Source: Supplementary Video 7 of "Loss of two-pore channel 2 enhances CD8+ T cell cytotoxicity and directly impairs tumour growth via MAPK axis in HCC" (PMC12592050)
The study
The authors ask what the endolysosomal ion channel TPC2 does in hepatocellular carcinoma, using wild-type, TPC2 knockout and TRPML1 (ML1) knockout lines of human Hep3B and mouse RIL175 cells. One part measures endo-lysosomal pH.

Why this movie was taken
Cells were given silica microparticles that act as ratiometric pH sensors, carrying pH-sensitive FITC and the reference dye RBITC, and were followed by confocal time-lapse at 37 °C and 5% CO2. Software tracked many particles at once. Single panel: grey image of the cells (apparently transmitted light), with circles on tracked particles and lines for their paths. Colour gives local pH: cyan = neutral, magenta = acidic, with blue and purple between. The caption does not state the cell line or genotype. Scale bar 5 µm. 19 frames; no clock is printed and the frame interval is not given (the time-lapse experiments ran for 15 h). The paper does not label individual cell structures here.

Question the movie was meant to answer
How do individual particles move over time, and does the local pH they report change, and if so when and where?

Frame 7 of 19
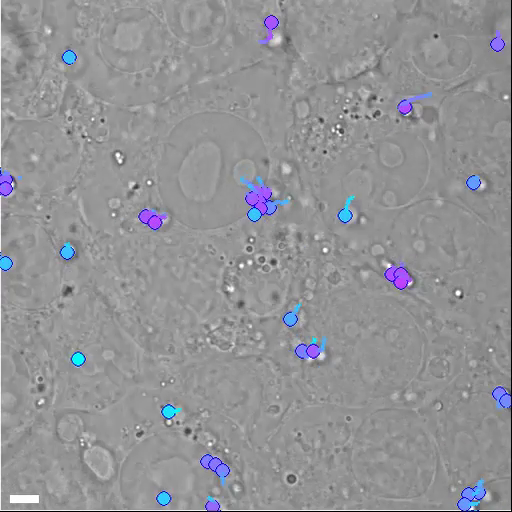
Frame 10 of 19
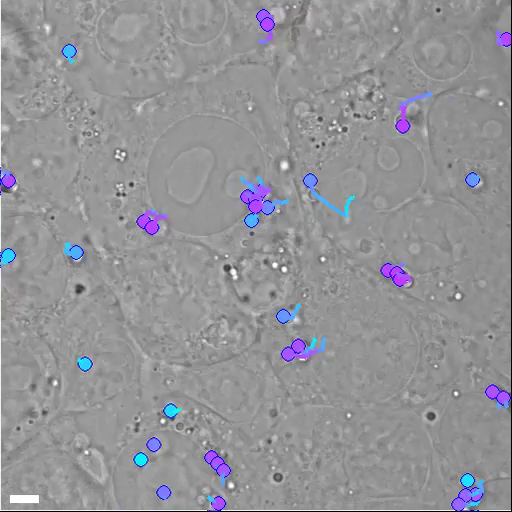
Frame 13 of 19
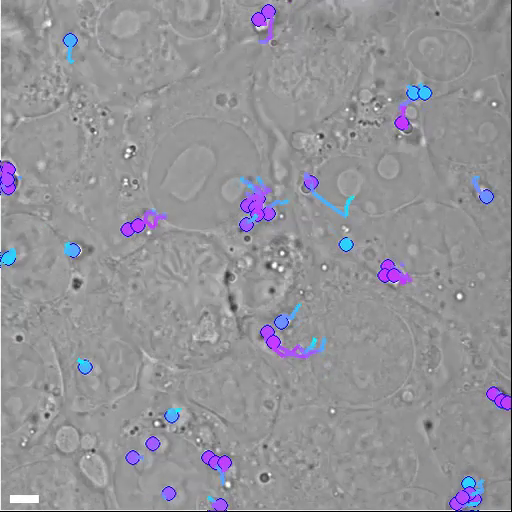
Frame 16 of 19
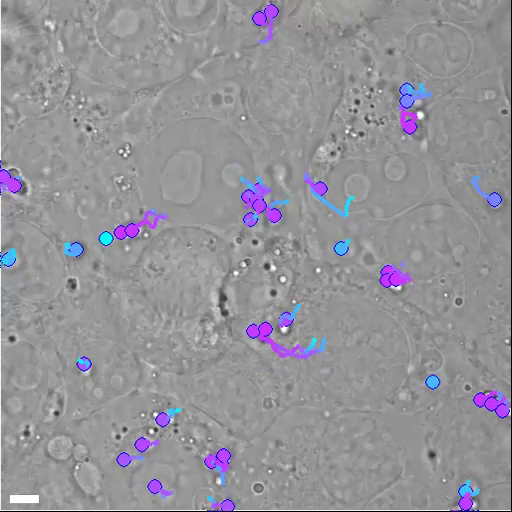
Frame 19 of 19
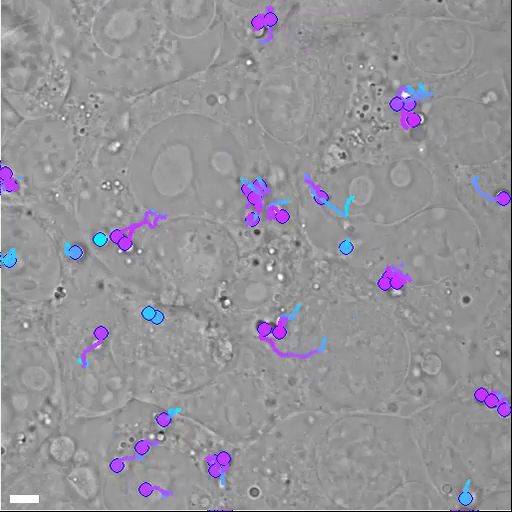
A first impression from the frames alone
Particles that first appear inside the field nearly always start near neutral, so cells are probably still engulfing them during the movie. Most interior particles newly tracked after about frame 7 begin near neutral: those around the lower-left nucleus (frames 7-10), the upper pair (frame 12), one right of the large nucleus (frame 12), one next to an acidic pair (frame 16) and a pair over the lower daughter (frame 18). By then most of the resident population is acidic. Focus drift or field entry should bring in a mix of pH values. A neutral-only inflow fits particles settling on the cell surface and being engulfed into the focal plane. Several then turn acidic within roughly 5-9 frames, while the one right of the large nucleus has barely changed seven frames after it appears. First appearance could therefore serve as an approximate time zero, which would separate uptake delay from acidification rate. Brighter FITC at neutral pH could also bias the tracker toward new neutral particles, so uptake is inferred.

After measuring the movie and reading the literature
Newly tracked particles start near neutral pH
In one movie of mouse liver cancer cells, all 13 sensor beads that joined the tracked set partway through read near neutral while most beads already there were acidic, which fits fresh beads still arriving to be taken up, the process the paper set out to record, although engulfment itself cannot be seen.

What cannot be tested comes first. No membrane label, quencher, raw fluorescence or depth information is available, so whether and when a bead is swallowed is inferred throughout.

The observation is real. From frame 7 on, 13 of 13 curated new discs begin between 0.02 and 0.29 on a neutral-to-acidic scale, while beads already present have medians of 0.51 to 0.70. An automatic rule without hand picking gave 12 of 13; the exception is an acidic bead already tracked that jumped about 25 pixels. Acidic first appearances do exist where clusters split and at the field edge, where entries are mixed. The claim therefore holds for isolated beads inside this one field only.

Video 4 proved to be the same recording, labelled RIL175 wild type, with just one bead painted over. It lets us look beneath the discs. At 12 tested positions there was no focused bead at first tracking, whereas an acidic doublet used as a check was plainly visible. No focused, untracked bead stood close by in the two frames before, apart from one dark spot 24 pixels away from one arrival. But only 6 of the 12 positions later came into clear contrast, and at least two beads turned acidic while still out of focus. 'Engulfed into the focal plane' is thus not supported as worded.

Detection used the red reference dye in projected z-stacks, which makes a bias toward bright green, neutral beads unlikely, and means that first appearance marks entry into the imaged depth. The best account is continued arrival of fresh beads, most likely from above, followed by uptake of many. Of 8 arrivals followed about 8 frames or more, at least 5 passed the midpoint of the scale, 2 did not and 1 is unclear. A shift of the stack exposing neutral beads that sat high on the cells cannot be wholly excluded.

Repeats could not be sought: the other movies colour one chosen bead each.

The paper set out to record this process. It states so, shows uptake rising for six hours, and defines uptake events that start outside at neutral pH. An earlier paper used the same kind of bead and the same event classes, and internalisation has been separated from acidification with quenched beads. What remains new is the count alone. Figure S1 could not be opened. Readers should also note that Video 7's overlay runs one to two frames ahead of its grey background. The finding is genuine but ordinary.

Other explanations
R1. FITC brightness biases detection to neutral beads: about 5%. Methods state red-channel segmentation and acidic discs stay tracked, about 79% of discs in frame 19. FITC bleed into 570-620 nm was not measurable here.
R2. Focus or stack drift exposing beads already present: about 8%. It should also bring in acidic isolated beads, and 0 were found; but beads sitting high on the cells could be both neutral and newly in range, which cannot be told from new arrival without z data. The measured in-plane drift of zero says nothing about z and may be locked by fixed borders.
R3. Colour tied to track age: about 2%. Frame-1 discs range .01-.52, and equal-age tracks differ widely (.27 to about .70 after 8-10 frames).
R4. Surface-bound beads never taken up (the paper's outer events): likely for some of the slow ones, not separable.
R5. Tracks filtered to favour uptake events: about 5%. Events were classified by eye; acidic edge and cluster-split tracks are shown, which argues against a strict filter.
DISPLAY CAVEAT: Video 7's overlay leads its own grey background by one to two frames. Its background at frame k equals Video 4 frame k-1, and contrast under the discs peaks at lag 0 to +1 in Video 4 (27.1, 26.9) against 24.4 at Video 7's own lag.

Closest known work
PMC12592050 (source, opened): same process, described as uptake events; pH at first detection is not plotted. PMC9052195 (opened) is the nearest other paper: charged FITC/RBITC silica microparticles in MCF-7 and MDA-MB-231 cells, neutral outside to acidic inside, the same three event classes, mean acidification 16.3 and 19.5 min. Left as new: only the count that 13 of 13 newcomers begin near neutral in RIL175 WT cells. PMC2699028 (opened): separates bead internalisation from acidification in epithelial cells by antibody quenching, the very separation the reader proposes. PMC3012653 (abstract only): sedimentation of particles onto cultured cells. PMC13587647 (abstract only): microparticle sensors of phagosome acidification.

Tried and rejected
A simple distance-transform linker fragmented tracks; a ring template missed isolated discs. The third detector still counts trail bits and swaps identities in tight clusters (upper pair, trio traces 2 and 3 merge), so births were curated by hand and then checked by an automatic rule. A before/after montage used backgrounds one frame early and was redone. Grey bead counts could not separate arrival from focus. Zero phase-correlation drift was not given weight. My earlier statement that new beads 'sharpen' is narrowed to 6 of 12 positions.

